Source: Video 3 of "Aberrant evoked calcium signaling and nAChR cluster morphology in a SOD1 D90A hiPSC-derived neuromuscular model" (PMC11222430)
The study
The authors make skeletal muscle cells from human induced pluripotent stem cells, from control lines and a line carrying the SOD1 D90A mutation, and compare their differentiation, acetylcholine receptors and calcium responses.

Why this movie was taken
It is one of four recordings, control or mutant, with or without α-bungarotoxin, a selective blocker of nicotinic acetylcholine receptors. This one should be control myotubes, differentiated for 4 days and pre-treated with α-bungarotoxin (3 µg/mL, 20 min, then washed). Cells are loaded with Fluo4 (grey, brighter when cytoplasmic calcium rises). Single confocal view, one frame every 2 s. Plain medium is added after about 30 s as a fluid-addition control, and 500 nM acetylcholine (ACh) after about 1 min; additions are labelled on the video. Scale bar 100 µm.

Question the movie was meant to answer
Does calcium in the pre-treated myotubes change after medium or acetylcholine is added, and if so when, in which cells and for how long?

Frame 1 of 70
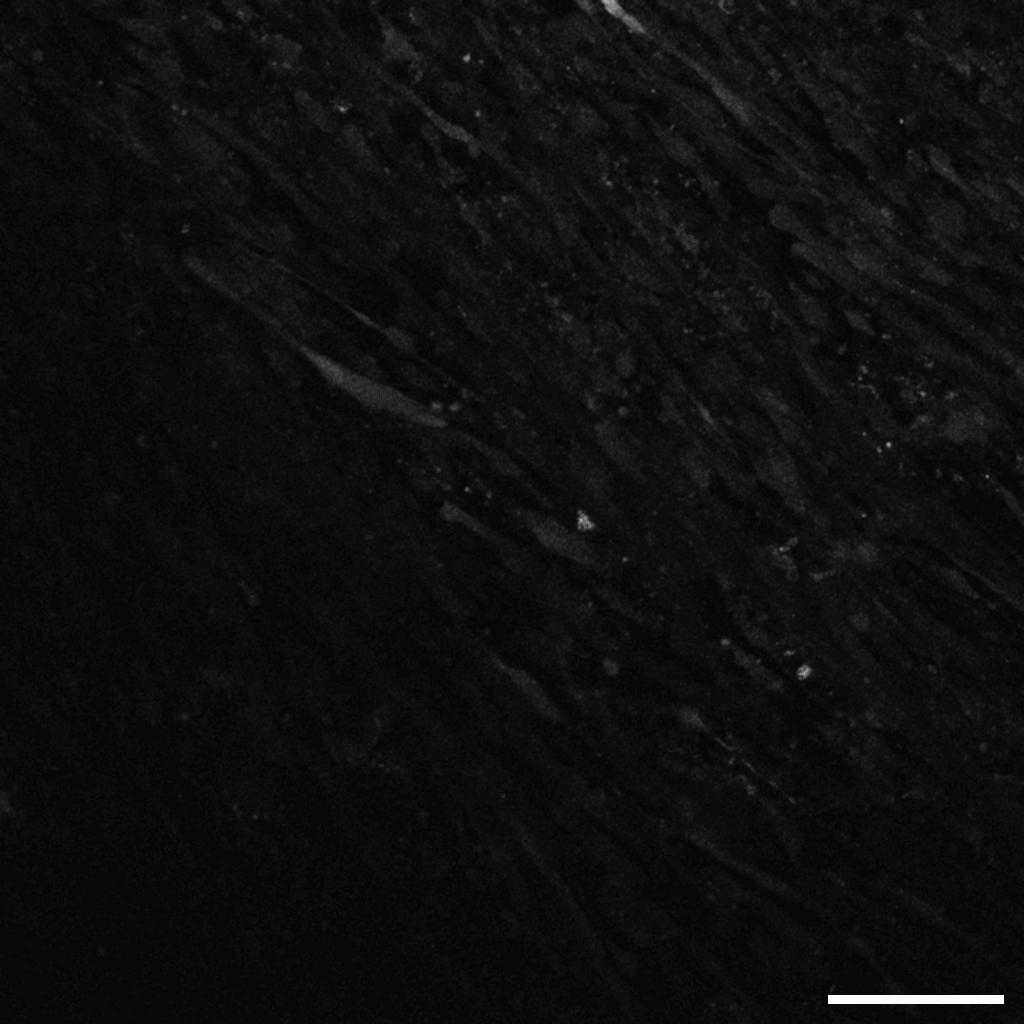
These are young human myotubes, elongated muscle cells formed by fusion of myoblasts, lying roughly parallel, probably among unfused mononucleated cells. In skeletal muscle, acetylcholine opens nicotinic receptors and the inflow of sodium depolarises the membrane. The voltage sensor Cav1.1 then triggers RyR1 to release calcium from the sarcoplasmic reticulum, and SERCA pumps it back. Immature receptors also admit some calcium directly. α-Bungarotoxin binds the receptor's α-subunits so tightly that block should outlast the wash. If it is complete here, acetylcholine should evoke little nicotinic calcium signal; any response would suggest unblocked receptors or another route, such as muscarinic receptors. The medium addition tests whether fluid flow or medium components alone stir calcium.

Before any addition, most cells appear to be at rest: Fluo4 is dim and fairly even along their length, consistent with low cytoplasmic calcium. A few spindle-shaped cells stand out, notably one at the upper edge and one long cell left of centre. They may hold more calcium, but Fluo4 is not ratiometric, so heavier dye loading or greater thickness in the focal plane could explain them too. The small bright specks are probably debris, dying cells or dye trapped in organelles. One frame cannot reveal spontaneous transients; the next frames set that baseline.

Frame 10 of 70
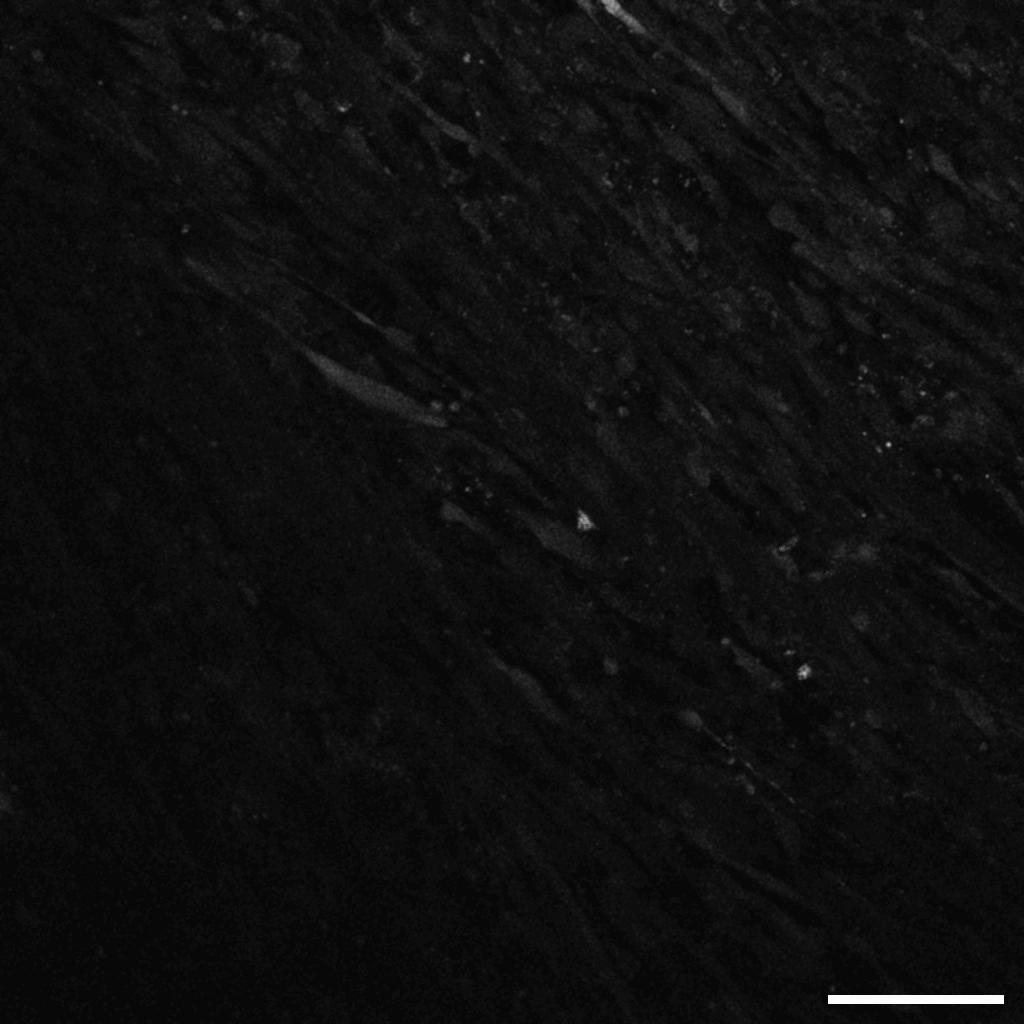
Before any addition, nearly all the cells stay at rest over these roughly 18 s, so calcium leak and entry appear balanced by removal through SERCA and plasma-membrane pumps. The bright cells at the upper edge and left of centre hold nearly steady, which argues against their being caught mid-transient; heavier dye loading, thickness or a stably higher calcium level all remain possible.

Two cells are clear exceptions. One slender cell right of centre brightens along its visible length in frame 3 only, having been indistinct in frame 2 and back to background by frame 4, so its calcium rise lasted less than about 4 s. A small cell left of centre rises in frame 4 and fades by about frame 8, a slower recovery that suggests weaker calcium removal or a longer release. Both are probably spontaneous transients. Immature myotubes are known to fire these, through spontaneous depolarisation or store release. With no acetylcholine added yet and receptors supposedly blocked, they need not involve nicotinic receptors. A lone, brief flash later would therefore not by itself demonstrate a response to an addition.

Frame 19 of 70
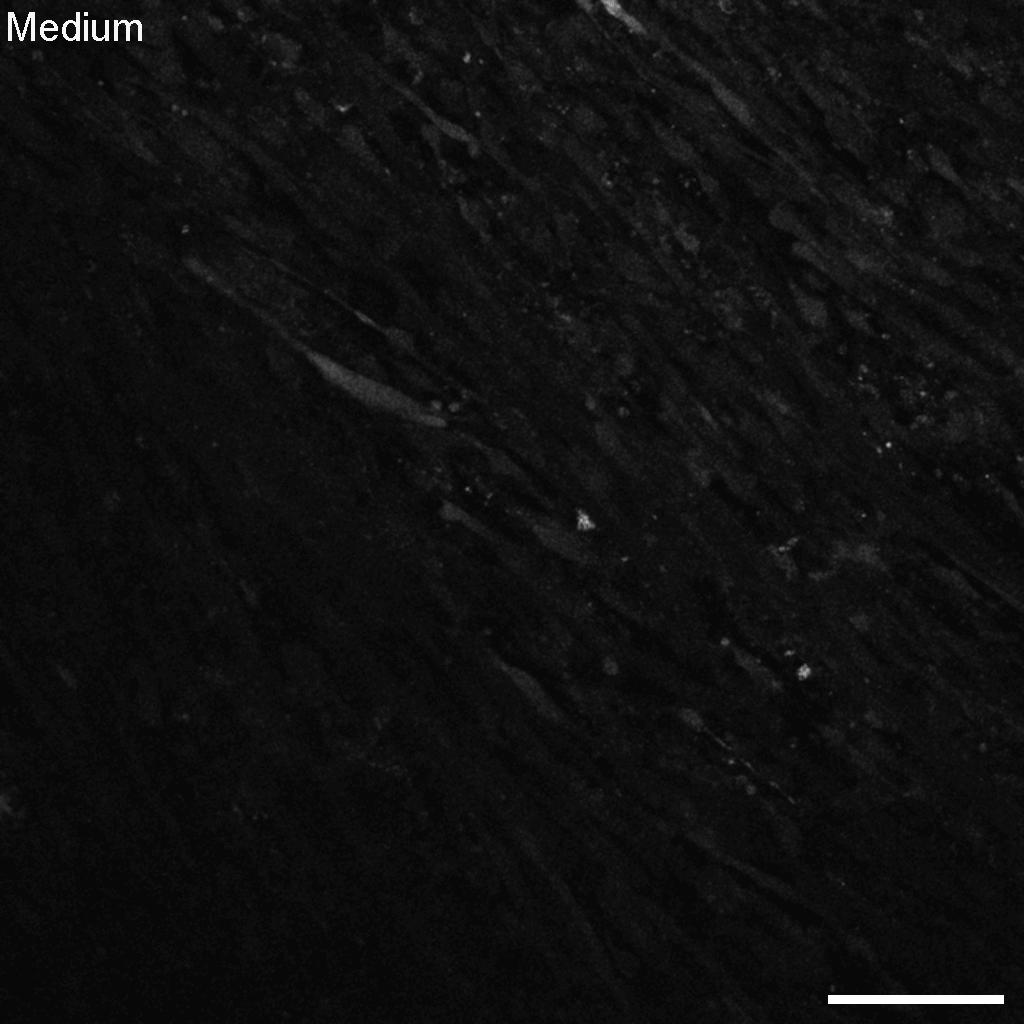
Individual muscle cells fire brief calcium transients while the population stays at rest, and the medium has so far evoked no shared response. At frame 12, before the medium label is seen, two small cells on the left flash. At frame 13 a long myotube near the upper left is lit along its visible length to a distinct end. It was dark at frame 12, still bright at frame 14 and almost dark again by frame 15, so the rise lasted about 4 to 6 s. Release along the whole cell suggests a spontaneous action potential triggering the sarcoplasmic reticulum, though a fast calcium wave would look the same at this sampling. Its neighbours stay dim, so the signal did not visibly spread between cells. This strengthens the earlier reading of spontaneous activity.

A short spindle-shaped cell begins to brighten at frame 14, peaks at frame 15 when the label appears, is faint by frame 16 and gone by frame 17, probably as SERCA clears the calcium. Because it started before the label, it is poor evidence for a response to fluid flow. One more small cell near the top flashes weakly at frames 16 and 17. Both resemble the flashes before addition.

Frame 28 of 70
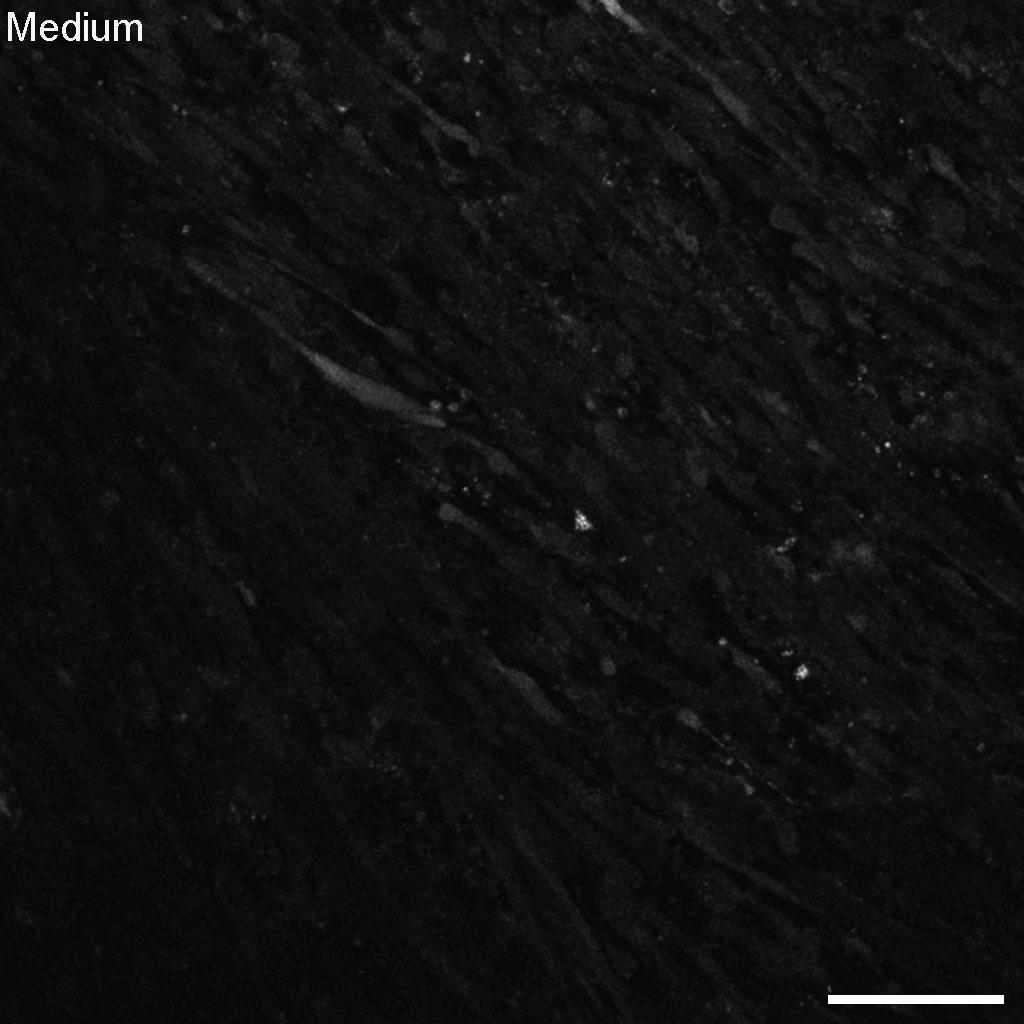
The muscle cells stay at resting calcium through these 18 s, so roughly 26 s after the medium label appeared there is still no shared response. Had flow or a medium component opened stretch-sensitive channels or driven store release across the culture, many cells should have brightened together, and none do. The brighter spindle cells change little, again favouring dye loading, thickness or stable calcium over a transient.

No whole-cell flash like those at frames 3, 13 and 15 appears, although a brief transient could fall between frames. Two small cells near the upper left do rise at about frames 22 and 23 and stay slightly brighter, so a few cells may be shifting their resting calcium slowly. A tiny spot in the upper right lights at frame 22 and is fainter and slightly displaced at frame 23, so it is more likely a drifting particle than a local calcium event. At frame 28 the whole culture shifts by about half a micrometre and dim areas brighten slightly, including cell-free ones; that is a mechanical or focus disturbance, not a calcium response. This quiet background should make any later shared acetylcholine response easy to recognise, but says nothing yet about how complete the receptor block is.

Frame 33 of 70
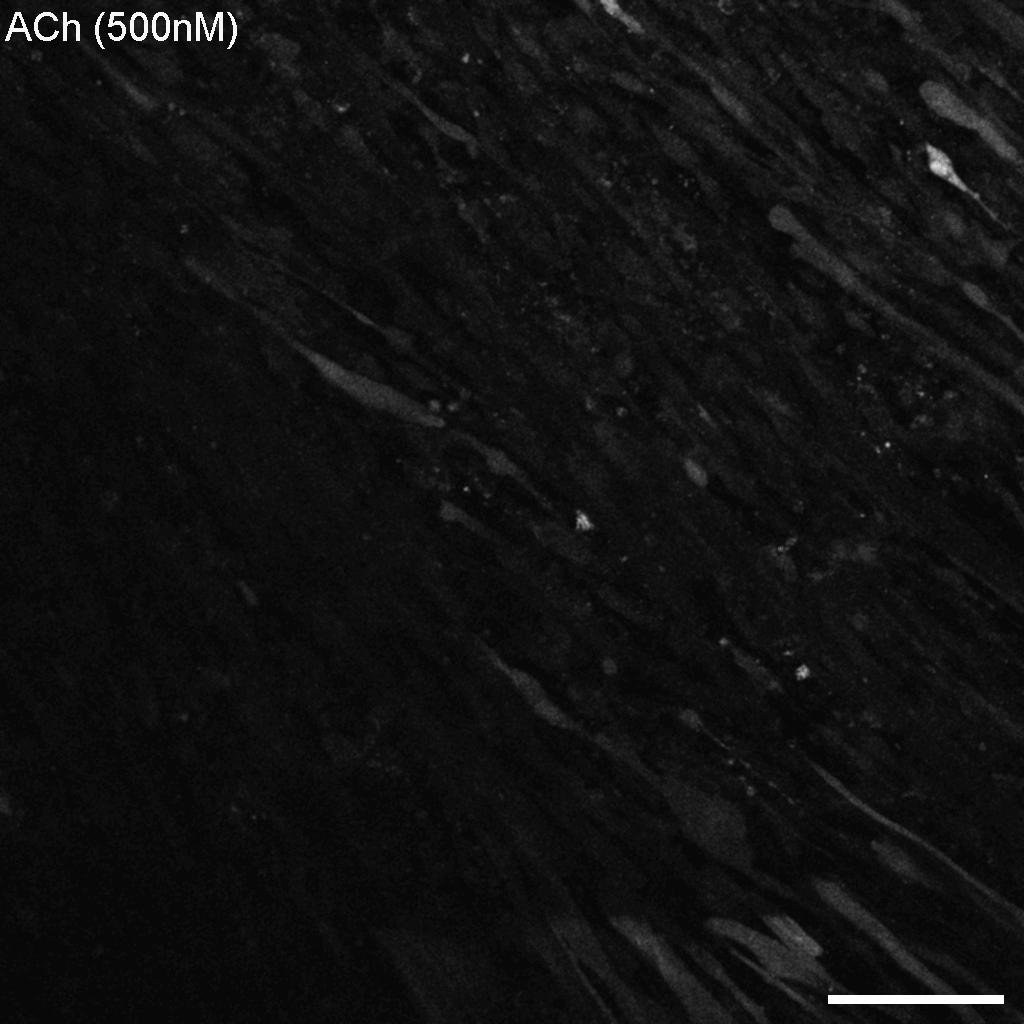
Acetylcholine is followed by a calcium response in part of the culture, the first shared activity in this movie. The label appears at frame 30 with the cells still quiet, but the culture jolts by about 1 µm at frames 28 and 29, so delivery may have begun up to about 4 s earlier. At frame 31 a group of myotubes at the upper right lights along its visible length. Most of these cells lose half or more of their added signal by frame 32 and some are near rest by frame 33, a single short transient of the kind seen spontaneously, though one spindle-shaped cell stays bright. Other cells at the upper edge and a few at the lower right, including one with a large swelling, light at frame 32, and most of these fade too.

In frame 33 many myotubes near the lower edge light at once, all cut off at the same level partway along their length. Calcium does not stop at such a line: the confocal scans each image downward, so these cells probably rose together just as the scan reached them, and cells already scanned could not show it yet.

The separate first groups may reflect uneven arrival of acetylcholine. Medium evoked nothing comparable, and this far exceeds the spontaneous flashes, so flow alone is an unlikely cause, although the medium addition did not visibly jolt the dish. If pre-treatment was as described, the rapid whole-cell rises suggest some nicotinic receptors escaped block; a muscarinic route, usually slower, remains possible.

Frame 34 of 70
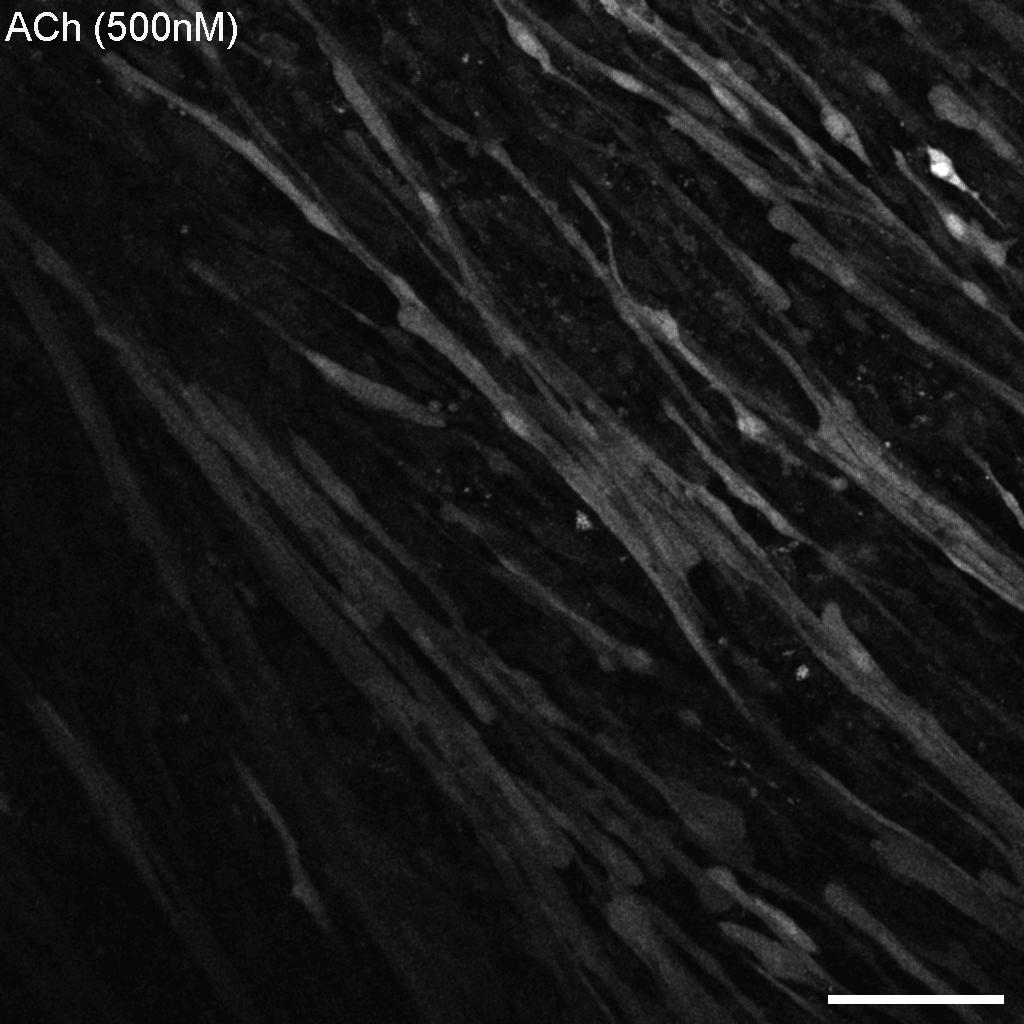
Most visible myotubes now raise cytoplasmic calcium together, about 6 to 8 s after the acetylcholine label appeared. Long and branched myotubes that were nearly invisible light along their length, including those on the left that had stayed at rest, while the strip along the lower edge, already lit at the end of frame 33, rises little further. The culture-wide rise therefore began as that previous scan finished and reached cells right across the field within about one 2 s scan. Myotubes at the upper right that had fired and largely recovered rise again, so the first burst was a separate brief transient, followed by this larger response.

Whole-length rises this fast fit membrane depolarisation triggering store release. Diffusion would take minutes to cross this field of nearly 600 µm, so flow probably carried acetylcholine to many cells at once; electrical coupling between immature myotubes could also help synchronise them. The spindle cell left of centre, bright at rest, brightens by only about half, and dark areas remain between myotubes, perhaps occupied by unfused cells lacking receptors or release machinery.

The response further weakens the case for complete nicotinic block: enough receptors may remain free, or the pre-treatment may differ from that assumed. A muscarinic route looks less likely at this speed, but is not excluded.

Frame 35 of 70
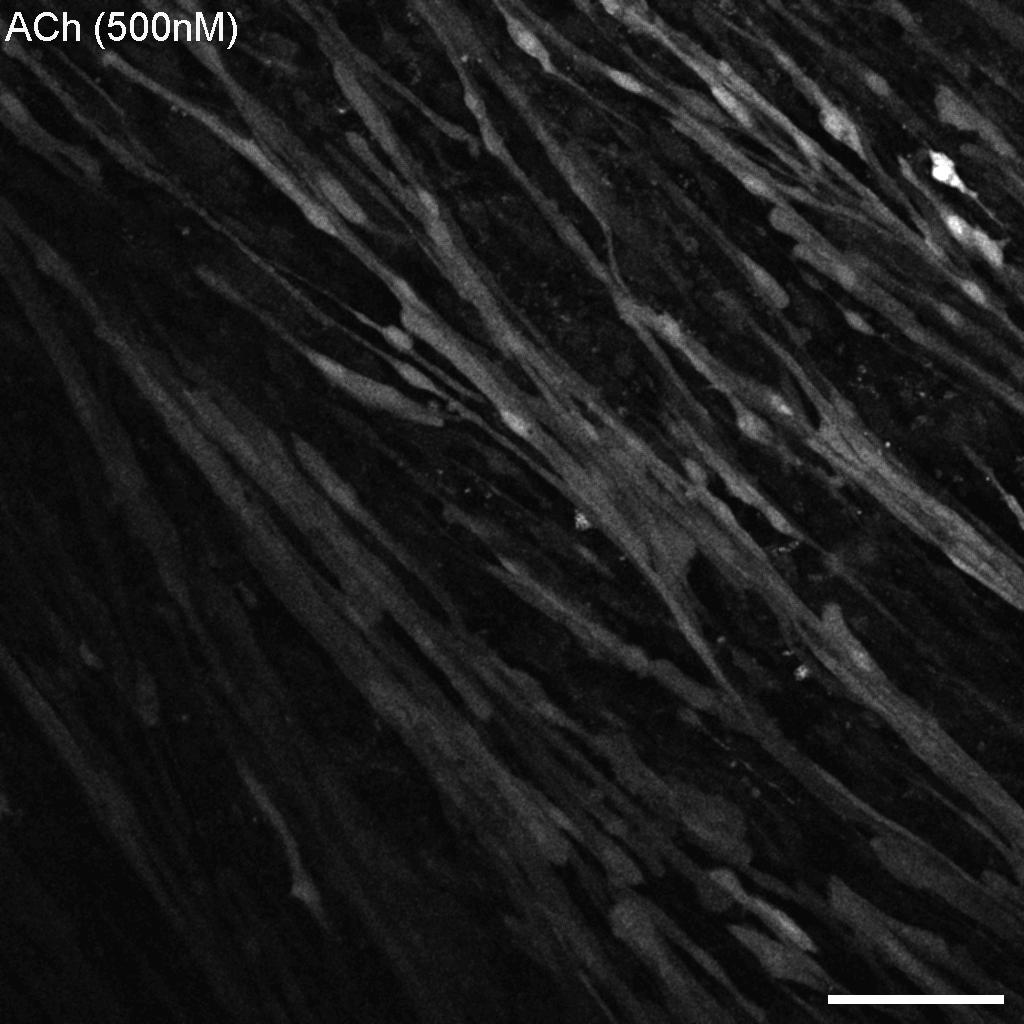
Acetylcholine is still recruiting muscle cells about 10 s after its label appeared, while most of those lit at frame 34 keep their calcium raised. Newly active are myotubes at the upper left and upper centre, and slender cells with swollen middles beside the large central myotubes. A few small cells at the far left also become faintly visible.

Several of these late cells lie right against myotubes that were already active. Uneven delivery by flow therefore cannot easily explain all of the stagger. The late cells probably depolarise more slowly, perhaps because they have fewer receptors, fewer unblocked ones, or less mature release machinery. The lag also argues against tight electrical coupling between all neighbours.

In the already active cells, release or entry is roughly keeping pace with SERCA, although a few beaded segments right of centre dim slightly. Several myotube ends are already pulling in; one near the lower edge withdraws by about 6 µm between frames 34 and 35. Calcium binding troponin probably drives this, so at least some cells have working myofibrils and loosely held ends, while the large myotubes mostly keep their length.

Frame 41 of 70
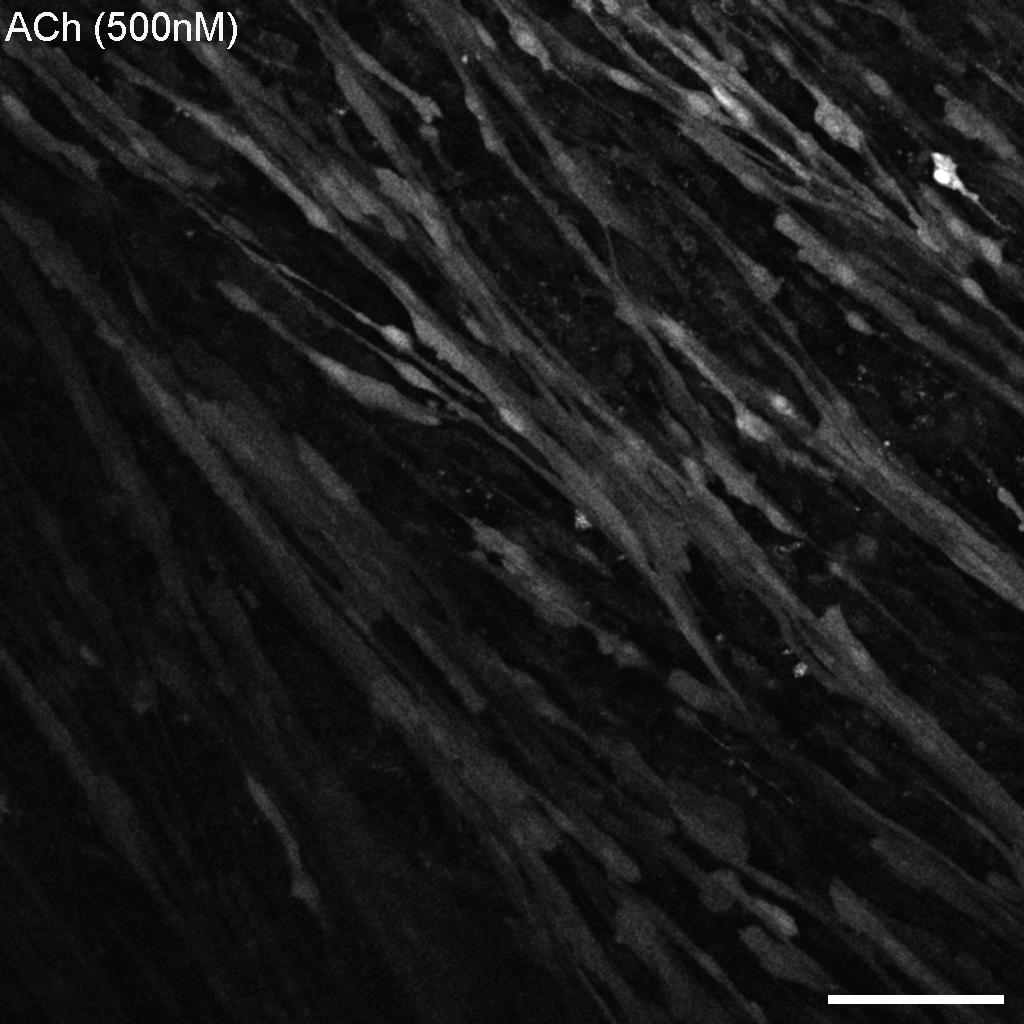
The myotubes hold cytoplasmic calcium raised while some go on contracting, about 22 s after the acetylcholine label. Cells at the upper left are still being recruited, mainly by frame 36, after which the culture declines slowly: by frame 41 typical lit areas keep about three quarters of their peak rise. A single action-potential transient would probably have decayed by now, so continued depolarisation, repeated firing or calcium entry probably offsets SERCA. Desensitisation may contribute to the slow fall.

Contraction is clearest in two cells. Just below centre, a cell that was dim at frame 35 lights at frame 36 and pulls in its upper end by about 8 µm in that interval and about 20 µm by frame 41, trailing a fine thread; a gap opens at the other end of the same group of cells. Another cell near the top starts only at about frame 38 although its calcium rose at frame 35, and has drawn its end in by nearly 30 µm by frame 41, finishing with a swollen, forked tip. The delay suggests its attachment held at first and then gave way under tension. These ends seem weakly anchored, whereas the large myotubes mostly keep their length, perhaps because they are better attached. Cell damage or detachment without active shortening is a less likely alternative.

